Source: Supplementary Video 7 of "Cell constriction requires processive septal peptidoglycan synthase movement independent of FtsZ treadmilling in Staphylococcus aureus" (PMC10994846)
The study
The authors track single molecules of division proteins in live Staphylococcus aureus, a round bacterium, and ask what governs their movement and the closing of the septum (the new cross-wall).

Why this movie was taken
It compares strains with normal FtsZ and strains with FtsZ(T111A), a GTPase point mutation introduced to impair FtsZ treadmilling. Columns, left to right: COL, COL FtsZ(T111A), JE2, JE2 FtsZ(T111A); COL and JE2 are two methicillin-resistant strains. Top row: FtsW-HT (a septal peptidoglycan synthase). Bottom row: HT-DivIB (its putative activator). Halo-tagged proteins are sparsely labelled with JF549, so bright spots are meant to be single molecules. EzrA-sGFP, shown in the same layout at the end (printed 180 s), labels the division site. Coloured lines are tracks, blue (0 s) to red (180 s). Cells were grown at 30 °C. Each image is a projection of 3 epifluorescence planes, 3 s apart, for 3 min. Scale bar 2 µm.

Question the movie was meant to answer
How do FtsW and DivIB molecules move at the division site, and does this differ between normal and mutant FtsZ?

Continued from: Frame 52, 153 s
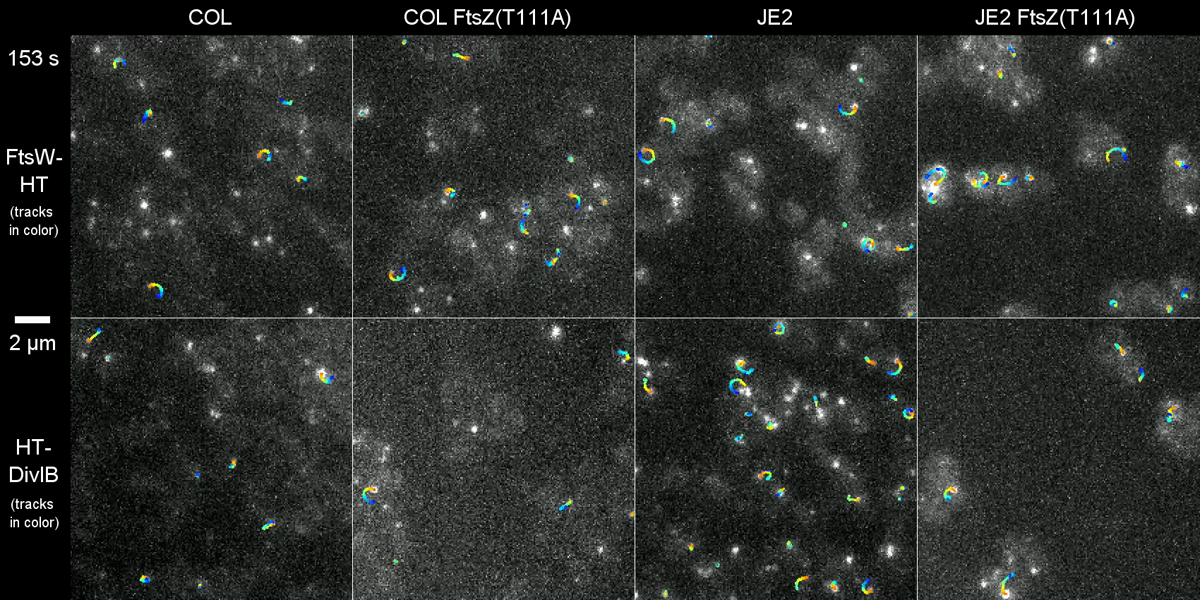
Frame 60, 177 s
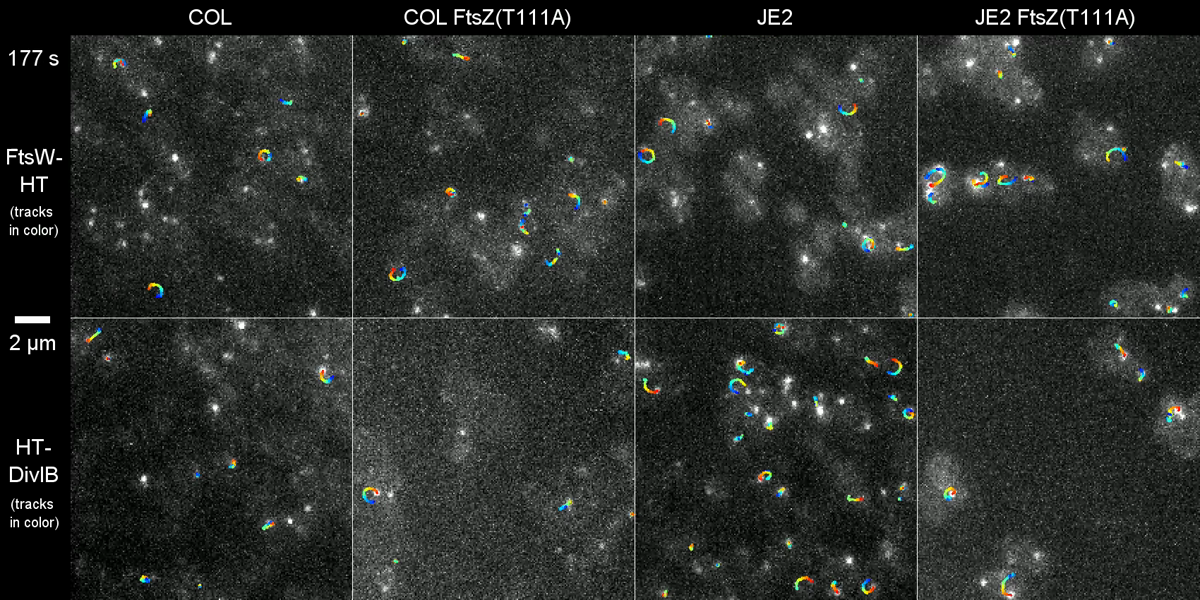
Bound FtsW and DivIB keep circling, and long or near-complete loops now appear for both proteins, with normal and mutant FtsZ. FtsW in COL bends almost closed, and the FtsW molecule in COL FtsZ(T111A) that I have followed since its hook adds a late segment around a loop about 0.8 µm wide: roughly 2 µm in 177 s, near 11 nm/s. DivIB also curls further in COL FtsZ(T111A) and JE2. Across the 21 clearest loops and arcs, speeds run from about 6 to 15 nm/s, with medians near 11 nm/s for both normal and mutant FtsZ. About half turn one way and half the other, so the ring imposes no single direction. Similar pace fits both proteins riding in one synthesis-driven complex, though only six of these loops are from mutant cells, too few to exclude modest slowing. Loops narrower than the roughly 1 µm cell are probably partly closed septa, which EzrA should test.

Short-lived states persist: a bright DivIB spot in COL FtsZ(T111A) fades sharply between 156 and 162 s, through bleaching, release or loss of focus, while untracked FtsW spots come and go nearby. Many finished tracks do not change.

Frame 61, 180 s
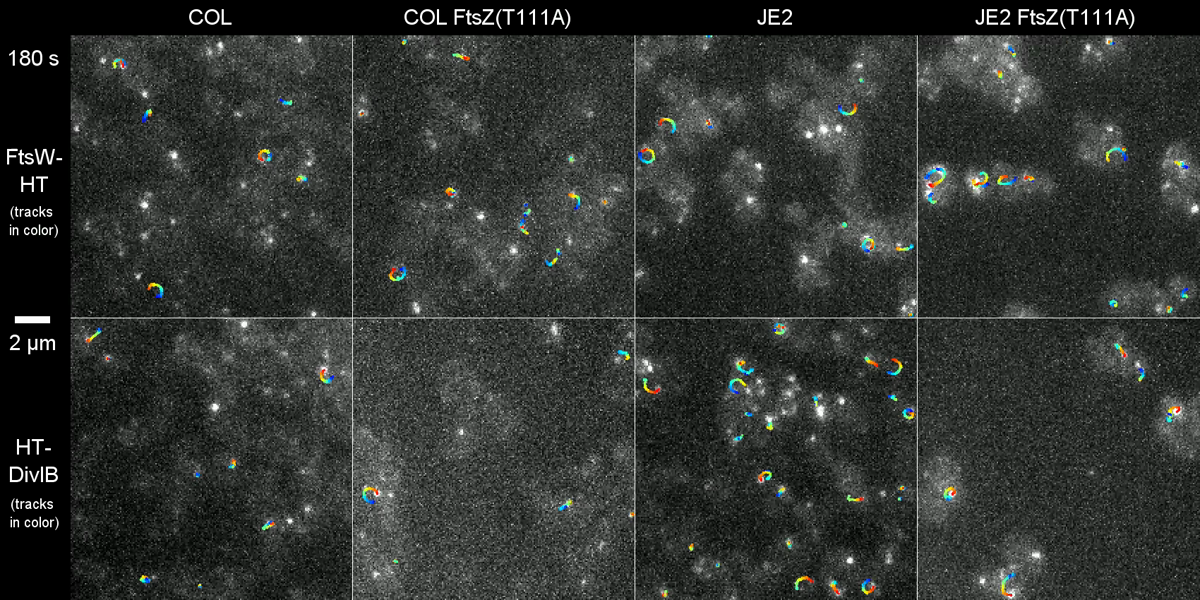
Directed travel by bound FtsW and DivIB adds nothing visible in this last 3 s, as expected: at 10-15 nm/s a molecule advances only 30-45 nm, less than a pixel. Short-lived molecules still change at once. Many dim FtsW spots in COL vanish or are replaced by others, while the brightest nearby holds its place, and a bright untracked DivIB spot in COL is lost in a single step, through bleaching, unbinding or loss of focus.

The completed tracks show similar slow arcs for both proteins with normal and mutant FtsZ, which favours wall synthesis over treadmilling as the motor. However, this movie does not manipulate synthesis, and a modest slowing could be missed. Not every bound molecule circles: one DivIB molecule in COL keeps a visible spot and late time coding but has shifted by no more than about 0.1 µm in 180 s. Travel along the optical axis is an unlikely excuse, because 180 s at 10 nm/s is 1.8 µm, more than half-way round a 1 µm ring, and would have carried it sideways. It is more likely held in an inactive or stalled complex, or fixed somewhere else. EzrA is not yet shown, so septal placement remains untested.

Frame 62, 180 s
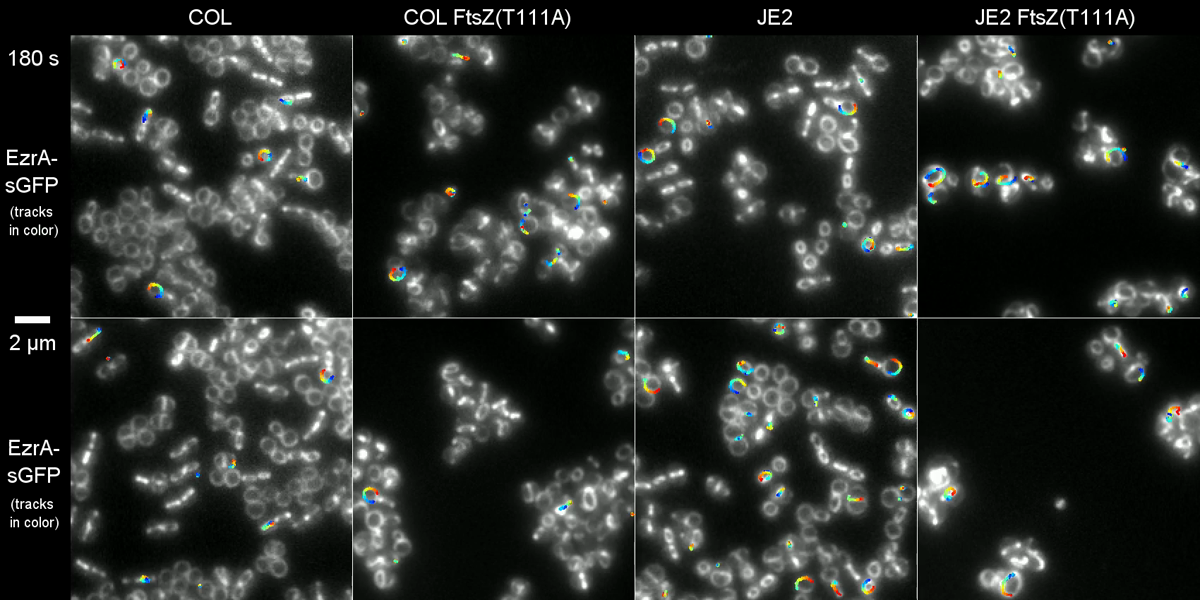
EzrA now places most of the circling FtsW and DivIB molecules at division sites. EzrA links FtsZ to the membrane machinery, and here it forms rings where septa lie face-on and bars or paired spots where they lie edge-on. No cell time has passed; only the labelled protein has changed. Curved tracks follow EzrA rings, including the DivIB arc and FtsW loop in COL FtsZ(T111A) and DivIB arcs in JE2, and the JE2 loop drawn by two FtsW molecules is a single ring. Straighter tracks run along bars, such as the COL DivIB track that stayed a dot for 75 s before moving. So many of the straighter tracks are probably the same circular travel seen side-on, which hides part of the path. The early DivIB row in COL also lies on a bar, supporting my first reading of it as an edge-on septum.

Some smaller loops sit on small rings, fitting partly closed septa, but the tracks cover much of the EzrA there. One small FtsW loop in COL FtsZ(T111A) has little EzrA around it, so its placement stays uncertain. The DivIB molecule in COL that never travelled lies beside a cell's bright EzrA rather than on it, so it may not be septal.

Mutant cells still build EzrA rings, though many look more irregular or clumped, possibly through altered FtsZ organisation or crowding. Septal motion in both backgrounds still favours synthesis as the motor; this movie does not test it directly.

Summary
*S. aureus* divides by building a cross-wall inward from a mid-cell ring. FtsZ filaments organise the machinery, FtsW polymerises septal peptidoglycan, and DivIB probably helps activate it. At 0 s both proteins appear as discrete spots over haze. Over the first 9 s, some molecules stay held, probably in division complexes, while others appear or vanish between samples through diffusion, exchange, bleaching or loss of focus. By 21 s several held molecules have crept into short dashes; by 69 s two FtsW molecules in one JE2 cell have outlined a ring between them, turning in the same sense; by 90 s some paths exceed 1 µm. Between 129 and 177 s, FtsW and DivIB trace long arcs and near-complete loops at roughly 6-15 nm/s, about half in each direction. Not all travel steadily: one DivIB molecule in COL sits for 75 s and then runs along a line, and another never moves. The EzrA image (180 s) places most long tracks on septal rings or along edge-on bars, so these molecules circle the division site. Slow circling fits complexes advancing as they insert wall, although this movie does not perturb synthesis.

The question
Partly answered. FtsW and DivIB molecules that stay bound move slowly and directionally around the septum. The clearest loops have a median near 11 nm/s both with normal FtsZ (15 loops) and with FtsZ(T111A) (6 loops), and EzrA at 180 s supports septal placement. I see no obvious difference between strains or between the two proteins. FtsZ treadmills at about 30 nm/s in other bacteria (PMC6386697). This argues against treadmilling as the pacemaker and favours a shared synthesis-driven complex. However, few mutant loops, projected paths and selection for long-lasting spots could hide modest slowing. This movie does not show that treadmilling was impaired, but in the paper's companion movie of EzrA the ring pattern changes more slowly in both mutants than in their parents. Nor does it block synthesis; in the companion antibiotic movie (JE2, 37 °C) most tracks stay short with imipenem, DMPI or vancomycin, while loops persist with the FtsZ inhibitor PC190723. Both fit synthesis as the motor.

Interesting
1. Molecules on loops narrower than about 0.7 µm seem somewhat slower (median about 8 nm/s) than those on wider loops (about 11 nm/s). Speed might fall as the septum closes, but tilted septa and the thickness of the drawn tracks could produce the same trend. Low confidence; test by measuring speed against EzrA ring diameter in vertically oriented cells, where septa lie flat.

2. Two DivIB molecules in COL look stationary for different reasons. One starts to move after 75 s along an EzrA bar and brightens as it does, as expected for travel round an edge-on septum, though a true pause is possible. The other stays put for 180 s and lies beside, not on, bright EzrA, so it may be a stalled complex or not septal at all. Moderate confidence in the behaviour, low in its cause; test with vertically oriented cells, and with inhibitors of septal synthesis, which should enlarge a stalled population.

3. Many FtsZ(T111A) cells show irregular or clumped EzrA, yet FtsW and DivIB still travel there. FtsZ dynamics may matter more for arranging the ring than for moving synthases. Moderate confidence in the irregularity, low in its cause, since crowding and focus contribute; test with super-resolution imaging of EzrA and FtsZ in density-matched cells, and wild-type FtsZ complementation.

